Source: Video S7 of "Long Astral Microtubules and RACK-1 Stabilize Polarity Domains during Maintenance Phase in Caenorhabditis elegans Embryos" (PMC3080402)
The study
The authors film one-cell C. elegans embryos by spinning disk confocal microscopy and use RNAi feeding to deplete the scaffold protein RACK-1 and other proteins, including several that act on microtubules. They test whether microtubules, particularly astral ones, have a role in cell polarity after it has been established.

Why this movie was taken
It is the control for the RNAi movies made in the same strain. The embryo expresses mCherry-PAR-6 (red; a protein of the anterior PAR complex), GFP-PAR-2 (green; the posterior PAR protein) and GFP-TBB-2 (green; a tubulin subunit, marking microtubules). PAR-2 and tubulin therefore share the green channel. Single panel, single mid-focal plane, anterior left and posterior right. Frames are stated to be 20 s apart, so 75 frames cover about 25 min. No clock or scale bar is visible in the frames supplied.

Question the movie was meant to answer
In a control embryo, where are the cortical PAR-6 and PAR-2 signals and the microtubules through the first cell cycle, and how, if at all, do they change over time?

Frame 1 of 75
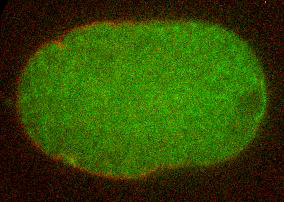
This one-cell embryo is early in establishing its anterior–posterior axis. From other work, the sperm-derived centrosomes trigger this step: local actomyosin contractility drops, cortical flow carries the anterior PAR complex (PAR-6, PAR-3, PKC-3) forward, and PAR-2 loads onto the vacated cortex, helped by microtubules that shield it from PKC-3. Mutual exclusion, with PKC-3 removing PAR-2 and PAR-2-recruited PAR-1 removing PAR-3, then maintains the two domains while the pronuclei meet and the spindle forms, so that division yields unequal daughters.

Here PAR-2 occupies only a short arc at the posterior pole, while PAR-6 lines the anterior cortex and extends along the flanks past mid-length, so the PAR-2 domain probably still has to grow. The anterior and middle cortex is indented and PAR-6 gathers at some folds, as expected of a contractile cortex, whereas the posterior cortex is smooth. A dim oval region just inside the PAR-2 arc is probably the sperm pronucleus, which excludes cytoplasmic GFP. No aster or spindle is resolved; the diffuse cytoplasmic signal is probably mostly unpolymerised tubulin plus unbound PAR-2.

As the control, this embryo will show whether the boundary, once set, stays put as astral microtubules grow, the baseline for the RNAi embryos.

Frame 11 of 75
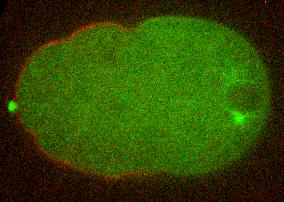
The PAR-6 domain is retreating anteriorly along a contractile cortex. Over about 200 s, PAR-6 clears from the posterior flanks and sharpens into an anterior cap, while a pseudocleavage furrow forms, deepens mainly on one side, then begins to relax. The PAR-6 edge sits at this furrow, and both shift forward to near mid-length, as expected if actomyosin flow carries PAR-6; the smooth posterior fits low contractility there.

The sperm centrosomes have matured: one becomes a bright tubulin focus with short microtubules, and a fainter one, probably partly out of focus, lies across the pronucleus, which is rounder and slightly farther from the cortex. Growth of these asters accompanies PAR-6 retreat but does not show that they drive it.

PAR-2 is barely distinguishable from cytoplasm at the posterior cortex, so its spread cannot be traced. The early posterior arc I called PAR-2 may have included centrosomal microtubules, since tubulin streaks followed beside the pronucleus. The anterior external spot is probably a polar body.

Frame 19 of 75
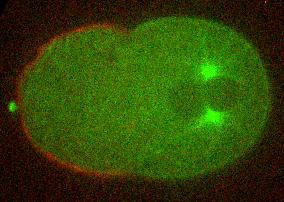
The oocyte pronucleus has migrated to the sperm pronucleus, and the two now lie side by side in the posterior half. The oocyte pronucleus is first clear near mid-length, moves little for about 40 s, then covers roughly a sixth of the embryo's length in the next 40 s. From other work, dynein carries it toward the centrosomes along sperm-aster microtubules; this late acceleration probably reflects its capture by them. The sperm pronucleus leaves the posterior cortex with its centrosomes, which now flank the pronuclear junction. Both centrosomes gather much more tubulin, as expected for maturation before mitosis, although the fainter one probably also entered focus.

PAR-6 is still retreating on both flanks, so polarity establishment is not yet over. Its edge moves from about 46% to 38% of embryo length on the deeply furrowed flank and from about 54% to 42% on the shallow-furrowed one, so the two edges nearly align. The pseudocleavage furrow on the deeper flank persists, so calling it relaxing was premature. PAR-6 clears up to that furrow while the asters enlarge. A faint posterior cortical rim probably marks PAR-2, but its edges remain unclear.

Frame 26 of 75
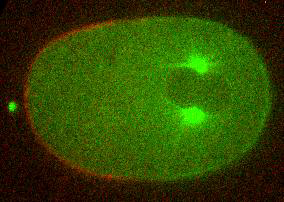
The embryo is moving from polarity establishment to maintenance. The pseudocleavage furrow shallows within about 40 s and is gone by about 80 s, and the anterior cortex smooths, probably because actomyosin contractility is subsiding. As it smooths, the anterior pole draws back by about 3% of embryo length, opening a gap from the polar body. PAR-6 nevertheless stays in an anterior cap, as bright as before, whose edges remain within a few percent of their earlier positions, so the furrow is not needed to hold the boundary. PAR-2 now gives a slightly clearer posterior rim, but its anterior limit is still unresolved.

The pronuclei press together, briefly with a tubulin strand between them, probably microtubules from the flanking centrosomes. The whole complex then begins centration, moving forward mostly in the last 40 s, with one centrosome slightly ahead; this may be the start of rotation, although the centrosome axis is still largely transverse. From other work, dynein pulling on astral microtubules powers both movements. Both pronuclei still exclude tubulin, so their envelopes probably remain intact.

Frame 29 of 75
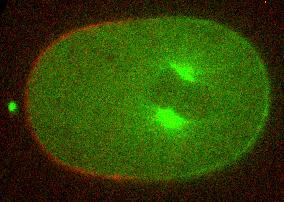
The embryo now begins rotating its nucleus–centrosome complex while still centring it. For about 40 s the complex mainly advances anteriorly. In the last 20 s one centrosome moves forward about 6% of embryo length while its partner advances much less, tilting their axis to nearly 20° from transverse. The joined pronuclei tilt the same way, so the complex is turning as a unit. The earlier lead I read as possible rotation was premature, because the axis first returned to nearly transverse. Once one centrosome leads, unequal dynein pulling on the two asters probably amplifies the tilt, bringing the future spindle toward the polarity axis.

Tubulin is drawn out along the pronuclear surfaces, probably as microtubules attached to or skirting the envelopes, which still exclude tubulin.

PAR-2 now forms a clearer posterior cortical crescent. The PAR-6 edges stay near their earlier positions, so the PAR-6 boundary holds through this movement of the asters.

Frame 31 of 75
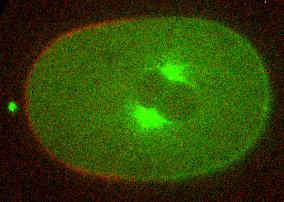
The nucleus–centrosome complex is approaching the embryo's centre and turning toward the polarity axis, but it rocks as it goes. In the first 20 s the trailing centrosome catches up while its partner barely moves, so the tilt falls from nearly 20° to about 10° from transverse. In the next 20 s the leading centrosome advances about 8% of embryo length and its partner much less, raising the tilt to nearly 30°. My earlier suggestion of simple amplification of a lead was therefore too smooth. The alternating advances suggest a fluctuating tug-of-war, probably as dynein engages and releases different sets of astral microtubules.

The pronuclei tilt with the centrosomes and still exclude tubulin, so the envelopes probably remain intact. The centrosome midpoint is now only slightly posterior to mid-length.

The PAR-6 cap may be starting to lean, reaching a little less far back on the leading centrosome's flank, but the few degrees involved are close to frame-to-frame scatter. The faint PAR-2 crescent stays posterior.

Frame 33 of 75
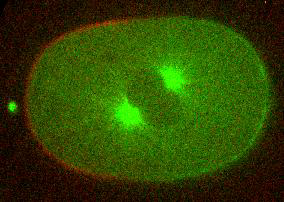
The nucleus–centrosome complex now makes a sustained turn, so rotation has overtaken centration. The centrosome axis swings from about 30° to nearly 40° and then just over 50° from transverse, without the earlier rocking. The leading centrosome advances about 4% of embryo length in each 20 s, while its partner makes little net progress along the long axis and shifts toward the midline. The centrosome midpoint is now almost at mid-length, so centration is nearly complete. Dynein probably pulls the leading aster anteriorly while comparable forces hold back the other, giving torque more than net travel; the embryo's elongated shape may favour this alignment.

The pronuclei turn with the centrosomes. They still exclude tubulin, although their outlines and junction look less distinct, too weak a change to call envelope breakdown.

The PAR-6 cap leans in the same sense as the complex, by roughly 10°. Near mid-length PAR-6 fades on the leading centrosome's flank while it holds or strengthens slightly on the other, so the boundary is becoming oblique. A cortex turning with the complex could do this; so could the embryo rolling and bringing a slanted boundary into the plane. The PAR-2 crescent stays posterior.

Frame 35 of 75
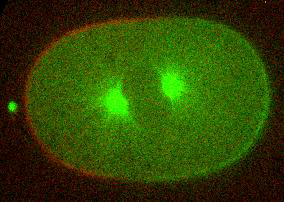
The nucleus–centrosome complex has almost finished aligning with the polarity axis, and its movement is now nearly pure rotation. The centrosome axis turns steadily, from just over 50° to about 65° and then 75° from transverse, while centrosome spacing stays almost constant. The leading centrosome's anterior advance slows from about 4% to 1% of embryo length per 20 s. Both centrosomes move toward the midline from opposite sides, and their midpoint settles at or just anterior to mid-length, so centration is essentially complete. Opposing dynein pulls are probably nearly balanced along the axis but still exert torque.

Tubulin from the leading centrosome flanks the pronuclear surface without crossing the dim region between the asters, so no spindle is visible. The pronuclear outlines are faint, leaving envelope state uncertain.

The PAR boundary leans further with the turn, to nearly 20° for the PAR-6 cap. PAR-6 now reaches to nearly half of embryo length on the trailing centrosome's flank but only to about 40% on the other, where PAR-2 has spread forward to about mid-length. The two domains shift together and stay mutually exclusive, so polarity is kept although the boundary moves.

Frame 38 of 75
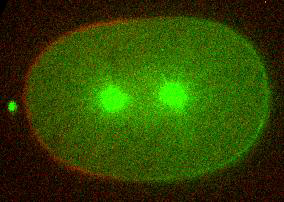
The nucleus–centrosome complex completes its alignment and the embryo enters mitosis, as the pronuclear envelopes become permeable and a spindle starts to assemble. The centrosome axis turns from about 75° to about 85° from transverse over 60 s, with spacing and midpoint nearly constant. For the first 20 s the region between the asters still excludes tubulin. It then fills to about cytoplasmic level within the next 20 s, and by the end it is slightly brighter than the surrounding cytoplasm.

Tubulin entry at this speed marks nuclear envelope breakdown, and the later excess suggests that tubulin is being concentrated or polymerised there. The microtubules skirting the pronuclei disappear, and the anterior aster then tapers toward its partner, probably as microtubules probe for chromosomes. No continuous spindle is resolved yet.

The PAR boundary keeps the oblique setting it took during rotation: PAR-6 still reaches about 8% of embryo length farther back on one flank than on the other, and PAR-2 stays farther forward on the opposite flank. The lean stops growing as rotation ends, which fits a link between the two but does not show one drives the other.

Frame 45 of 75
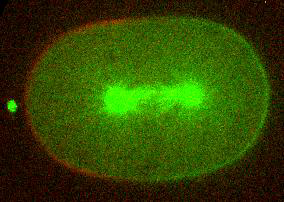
The embryo builds its mitotic spindle, then starts shifting it posteriorly, turning cortical polarity into an off-centre division. For about 60 s the centrosomes hold position after drawing slightly together, while tubulin fills in between them, as kinetochore and interpolar microtubules probably assemble. Two half-spindles then taper toward a dimmer central gap, probably the metaphase plate, though chromosomes are unlabelled.

Over the next 80 s the posterior pole moves back about 6% of embryo length while the anterior pole barely moves. Pole spacing grows from about 22% to 28%, and the midpoint passes from near mid-length to clearly posterior. From other work, PAR polarity enriches GPR-1/2 posteriorly, strengthening dynein pulling there. The central gap has not widened, so the lengthening could be late metaphase or earliest anaphase.

PAR-6 and PAR-2 keep their oblique boundary without a further clear lean. The anterior PAR-6 cap loses roughly a fifth of its cortical signal while cytoplasmic PAR-6 does not fall, so bleaching alone is unlikely; PAR-6 may be leaving the cortex, or focus may have changed. The posterior PAR-2 rim meanwhile strengthens.

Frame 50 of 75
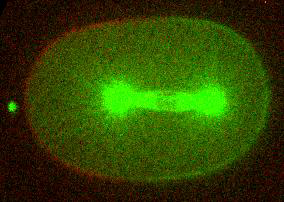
The embryo passes from metaphase displacement into anaphase, pulling an already off-centre spindle apart asymmetrically. For about 60 s the half-spindles flank a narrow gap, probably the unlabelled metaphase plate, while the posterior pole keeps advancing, so the earlier lengthening was probably pre-anaphase. The gap widens slightly by 80 s, then abruptly to about 6–7% of embryo length in the last 20 s, as expected when cohesin is cleaved and sister chromatids part. Faint tubulin still bridges it, probably interpolar microtubules forming the central spindle.

Pole spacing grows from about 28% to 37%, mostly because the posterior pole moves back; the anterior pole ends near where it started, leaving the midpoint near 57% of embryo length. Stronger posterior dynein pulling would explain this.

Cortical PAR-6 in the anterior cap drops by about half in these 100 s while its cytoplasmic signal stays level, too fast and too local for bleaching. Release from the cortex is likely, though a focal shift could add to it; cortical PAR-6 also fades through division in the authors' PAR-6-GFP control. PAR-2 stays posterior, and on the flank where it lay farthest back its edge begins to creep forward. No cleavage furrow is visible.

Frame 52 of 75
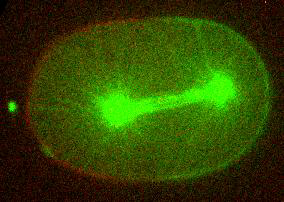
The spindle is elongating through anaphase and swinging across the embryo's long axis, evidence that cortical pulling is strong but uneven. Pole spacing grows from about 37% to 42% of embryo length. The posterior pole moves toward one flank throughout, whereas the anterior pole swings toward the opposite flank mainly in the last 20 s, leaving the spindle tilted about 10°. No return swing is visible yet. From other work, alternating engagement of dynein by astral microtubules on opposite sides drives such rocking. A tubulin fibre, probably a microtubule bundle, runs from the posterior aster to the cortex of the flank it approaches, so asters do contact the cortex now.

The midzone narrows and its central gap fills with tubulin, probably as interpolar microtubules bundle into the central spindle.

On the flank where PAR-2 lay farthest back, its rim brightens and reaches forward to about 60% of embryo length, as expected if cortex now flows toward the future furrow, as known in this embryo (PMC5117871). The anterior PAR-6 cap stays faint. A small green-channel patch appears at a slight anterior cortical irregularity; its identity is unclear. No cleavage furrow is visible.

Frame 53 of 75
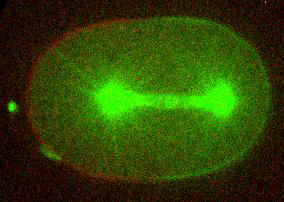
The spindle makes the return swing that was missing before, so cortical pulling on the asters is oscillating rather than simply tilting the spindle. In 20 s both poles cross back in opposite directions, each by about 4–5% of embryo length, and the tilt falls from about 10° to nearly zero. Probably, dynein engagement has shifted to the opposite side at each pole, though elastic restoring forces from the microtubules could also help. Elongation slows: pole spacing grows only from about 42% to 44%, with the midpoint still near 57–58% of embryo length.

In the midzone, tubulin forms a small brighter patch between two dimmer stretches, probably where antiparallel interpolar microtubules overlap in the central spindle. A faint tubulin fibre extends from the anterior aster toward the anterior cortex.

The anterior PAR-6 cap stays faint. PAR-2 is bright on both flanks behind mid-length, its edges now nearly level at about 55–57% of embryo length, so its oblique boundary is straightening. The anterior cortical patch is larger and lens-shaped, perhaps the second polar body coming into focus. No definite furrow is visible.

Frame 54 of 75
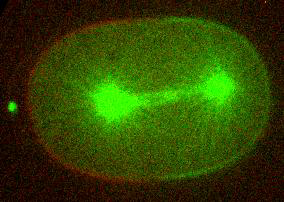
The spindle keeps rocking while elongation pauses, so force on the asters is now appearing mainly as transverse motion. Pole spacing stays near 44% of embryo length, with the midpoint still around 57–58%. The posterior pole swings toward one flank by about 5%, whereas the anterior pole shifts only about 1–2% the other way, restoring a tilt of about 8–9°. This larger posterior excursion fits stronger posterior dynein pulling, known from other work; the 20 s sampling is too coarse to give the oscillation period.

The link between the asters thins and dims, especially beside the posterior aster, while a tubulin-rich patch persists midway. Half-spindle microtubules are probably disassembling as central spindle overlaps remain, although tilt out of focus could contribute. The posterior aster becomes rounder and smaller than the anterior one.

PAR-6 and PAR-2 show no further clear edge shift, and no definite furrow appears. The anterior cortical patch vanishes after only about 40 s. A polar body carried through the focal plane would do this, because in other work the cortex rotates before the first cytokinesis (PMC6803361), but its identity remains unconfirmed.

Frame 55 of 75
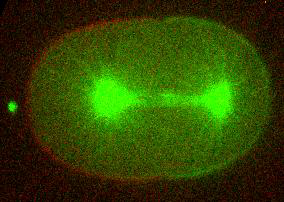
The spindle swings back again while its posterior aster changes shape, so cortical pulling is still strong late in anaphase. In 20 s the posterior pole returns across the midline by about 5% of embryo length, while the anterior pole shifts about 2% the opposite way, bringing the tilt close to zero. Pole spacing barely changes, at about 45%, so elongation is nearly finished.

The posterior aster goes from round to transversely stretched, with a flattened posterior face, while the anterior aster stays bulkier. In other work, the posterior centrosome flattens as cortical dynein pulls it apart; that probably begins here. Tubulin recovers slightly beside the posterior aster but dims further on the anterior side of the central patch, so half-spindle disassembly is probably real there even if tilt hid part of the other side.

PAR-6 now extends along both flanks past mid-length, farther back than before anaphase on the flank where it had been short, while the anterior cap stays faint. Cortical flow toward the equator could carry it there. One flank dips very slightly at about 55% of embryo length, where PAR-6 and PAR-2 now meet, possibly the first furrow ingression but too shallow to call.

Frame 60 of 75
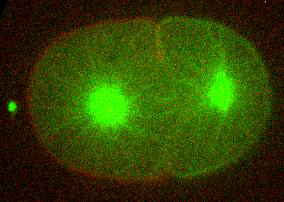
The embryo has begun cytokinesis, and the furrow is partitioning it where the PAR domains meet. The slight dip noted earlier was the real start: it becomes a clear notch within 20 s, then folds inward about a quarter of the embryo's width. The opposite flank makes only a shallow notch, so ingression is asymmetric, as is common in this embryo, probably through uneven contractile-ring constriction. PAR-6 lines the fold and marks its tip, probably carried in with anterior cortex, although the doubled membranes could intensify it; PAR-2 stays posterior to it.

Rocking stops. The spindle settles into a slow tilt of about 7° without reversing, and pole spacing stays near 46%, so cortical pulling is probably weaker or more balanced. The anterior aster rounds while the posterior one becomes narrow and transversely stretched, supporting the earlier flattening. The midzone thins to a fine strand, then to faint streaks, probably through microtubule disassembly, drift out of focus, or both. The off-centre furrow should yield a larger anterior cell.

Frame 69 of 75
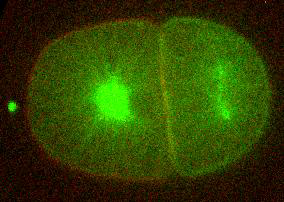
The embryo completes its furrow in this plane, dividing the zygote into a larger anterior cell, AB, and a smaller posterior cell, P1. The leading fold reaches about half the embryo's width within 60 s while the opposite notch deepens, and a continuous partition spans the embryo by about 100 s. Tubulin briefly gathers at the advancing tip, probably compacted central spindle, so the midzone had not fully disassembled.

P1's flattened aster resolves into two foci by about 100 s, which move apart transversely to about 18% of embryo length as tubulin dims. Dynein is probably pulling apart the pericentriolar material and the centriole pair within it. AB's aster stays compact and bright, probably under weaker pulling, though saturation could hide duplicated centrosomes.

PAR-6 remains on AB's outer cortex and PAR-2 on P1's. The partition carries PAR-6 and increasing green-channel signal, perhaps PAR-2, but its two membranes are unresolved. Polarity thus appears to be inherited by the daughters.

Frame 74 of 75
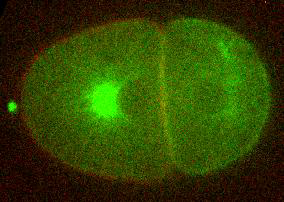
The daughters leave mitosis and rebuild interphase nuclei. In AB, a round region that excludes tubulin becomes clear within about 40 s between the aster and the partition, reaching roughly 11–12% of embryo length across. A fainter one appears in P1 just anterior to its tubulin arc. Exclusion implies that nuclear envelopes have resealed around the unlabelled chromosomes, with nuclear import probably swelling them.

AB's aster shrinks, and its nuclear face becomes concave as its microtubules skirt the new nucleus. P1's two foci spread into a dim arc around the nucleus; one remnant ends farther toward a flank, so separation probably continues. From other work, centrosomes shed pericentriolar material at mitotic exit. P1's appears further along, perhaps because stronger posterior pulling tears it apart, although focal drift could add to the dimming.

PAR-6 stays on AB's outer cortex and PAR-2 on P1's, while PAR-6 is strongest midway along the partition. The cortical pattern therefore persists as both asters shrink, though which daughter's membrane carries the partition signal remains unresolved.

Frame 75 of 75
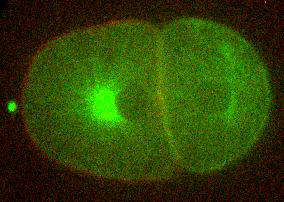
The newly formed daughters reshape their shared boundary as mitotic exit continues. The partition, already slightly bowed, curves a little more, with P1 bulging into AB by nearly 3% of embryo length and the bend sharpest in one half. P1 probably has higher cortical tension or internal pressure, although a shift in focal plane could contribute.

AB's aster shrinks slightly and its concave nuclear face becomes oblique, with a tubulin point extending along one side of the nucleus. Faint streaks radiate from it, probably longer microtubules emerging as the bright centre disperses. P1's tubulin sharpens into a thin stretch along the posterior face of its nucleus, so the earlier dimming was probably partly focal and not simply disassembly.

PAR-6 stays on AB's outer cortex and the partition, and PAR-2 on P1's. Across this control cycle the domains never mixed or collapsed, but they were not fixed: the boundary leaned by nearly 20° as the nucleus–centrosome complex rotated, cortical PAR-6 faded in the anterior cap from mitosis into anaphase, and both domains shifted to meet at the furrow. This does not show whether microtubules help maintain polarity; that needs the depletions.

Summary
Cortical flow and mutual exclusion between PAR proteins polarise the embryo; in other work, posteriorly biased dynein pulling then displaces the spindle. PAR-6 retreats to an anterior cap, first with its edge at the pseudocleavage furrow (0–3.5 min) and then a little further (to about 6 min), and the cap outlasts that furrow. The pronuclei meet by 6 min. The nucleus–centrosome complex centres and turns between about 8 and 11.5 min, at first with rocking, and the PAR boundary leans in the same sense (about 9.5–11.5 min). Tubulin enters the nuclear region near 12 min, marking envelope breakdown, and a spindle forms. The posterior pole moves back from about 13.5 min, and anaphase starts near 16.3 min, as cortical PAR-6 falls by about half. The spindle elongates to about 45% of embryo length and rocks until about 18 min, while both PAR domains shift to meet at the future furrow. A furrow starts at 18 min on one flank, and a partition spans the plane by about 21.5 min, leaving a larger AB and smaller P1. Both rebuild nuclei by about 24.5 min. PAR-6 stays on AB's outer cortex and PAR-2 on P1's.

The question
The movie answers mostly. PAR-6 starts at about 53% and 63% of embryo length on the two flanks and clears to about 38–42% (frames 1–20). The cap then leans by nearly 20°, reaching nearly half of embryo length on one flank and about 40% on the other (29–38), and keeps this lean until anaphase. PAR-2's crescent becomes measurable from about frame 26: in metaphase its edge lies near 50% on one flank and 70% on the other, then at 55–60% on both (53–58), where PAR-6 meets it. Anterior cortical PAR-6 dims strongly (35–57) without a fall in cytoplasmic PAR-6. The domains therefore stay exclusive but move and weaken. In a single plane, rolling of the embryo or focus could mimic part of this. Microtubules form paired asters (11–35), a displaced, rocking spindle (45–55), then shrinking daughter asters (69–75); a few astral fibres reach or nearly reach the cortex (52, 53, 57–62). One control cannot show that microtubules maintain polarity.

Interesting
1. The PAR boundary leans as the complex rotates (29–36) and straightens before furrowing (48–58). The lean is several times the frame-to-frame scatter, and PAR-6 and PAR-2 shift together; the cause is a guess. Cortex may turn with the complex, then flow to the equator, as known at cytokinesis (PMC5117871), or a slanted boundary may roll through the plane. In the authors' GFP-PAR-2 control the boundary is also slanted, then straight at the furrow. Whole-embryo stacks with a cortical landmark, with and without dynein depletion, would test it.

2. Cortical PAR-6 in the cap halves as anaphase begins (45–50). Steady cytoplasmic signal argues against bleaching, and the PAR-6-GFP control also fades. In other work PLK-1 disperses PAR-3 clusters after establishment (PMC7859328), but whether that explains this later fall is unknown. Cortical PAR-3 and PAR-6 counts through mitosis would test it.

3. P1's aster flattens, splits and disperses while AB's stays compact (55–75). Stronger posterior pulling may tear apart pericentriolar material; in other work posterior material disperses faster, and GPR-1/2 depletion slows this only by about a quarter (PMC5829501), so pulling is not the whole cause. Focal drift and saturation may exaggerate the difference here; labelled SPD-5 in z-stacks would separate them.

4. The partition carries PAR-6 and green-channel signal, with PAR-6 strongest midway along it (69–75). The furrow may have drawn in both domains, or the daughters may be redistributing PAR proteins. PAR-2 without GFP-tubulin, and labelling one daughter's membrane, would help.

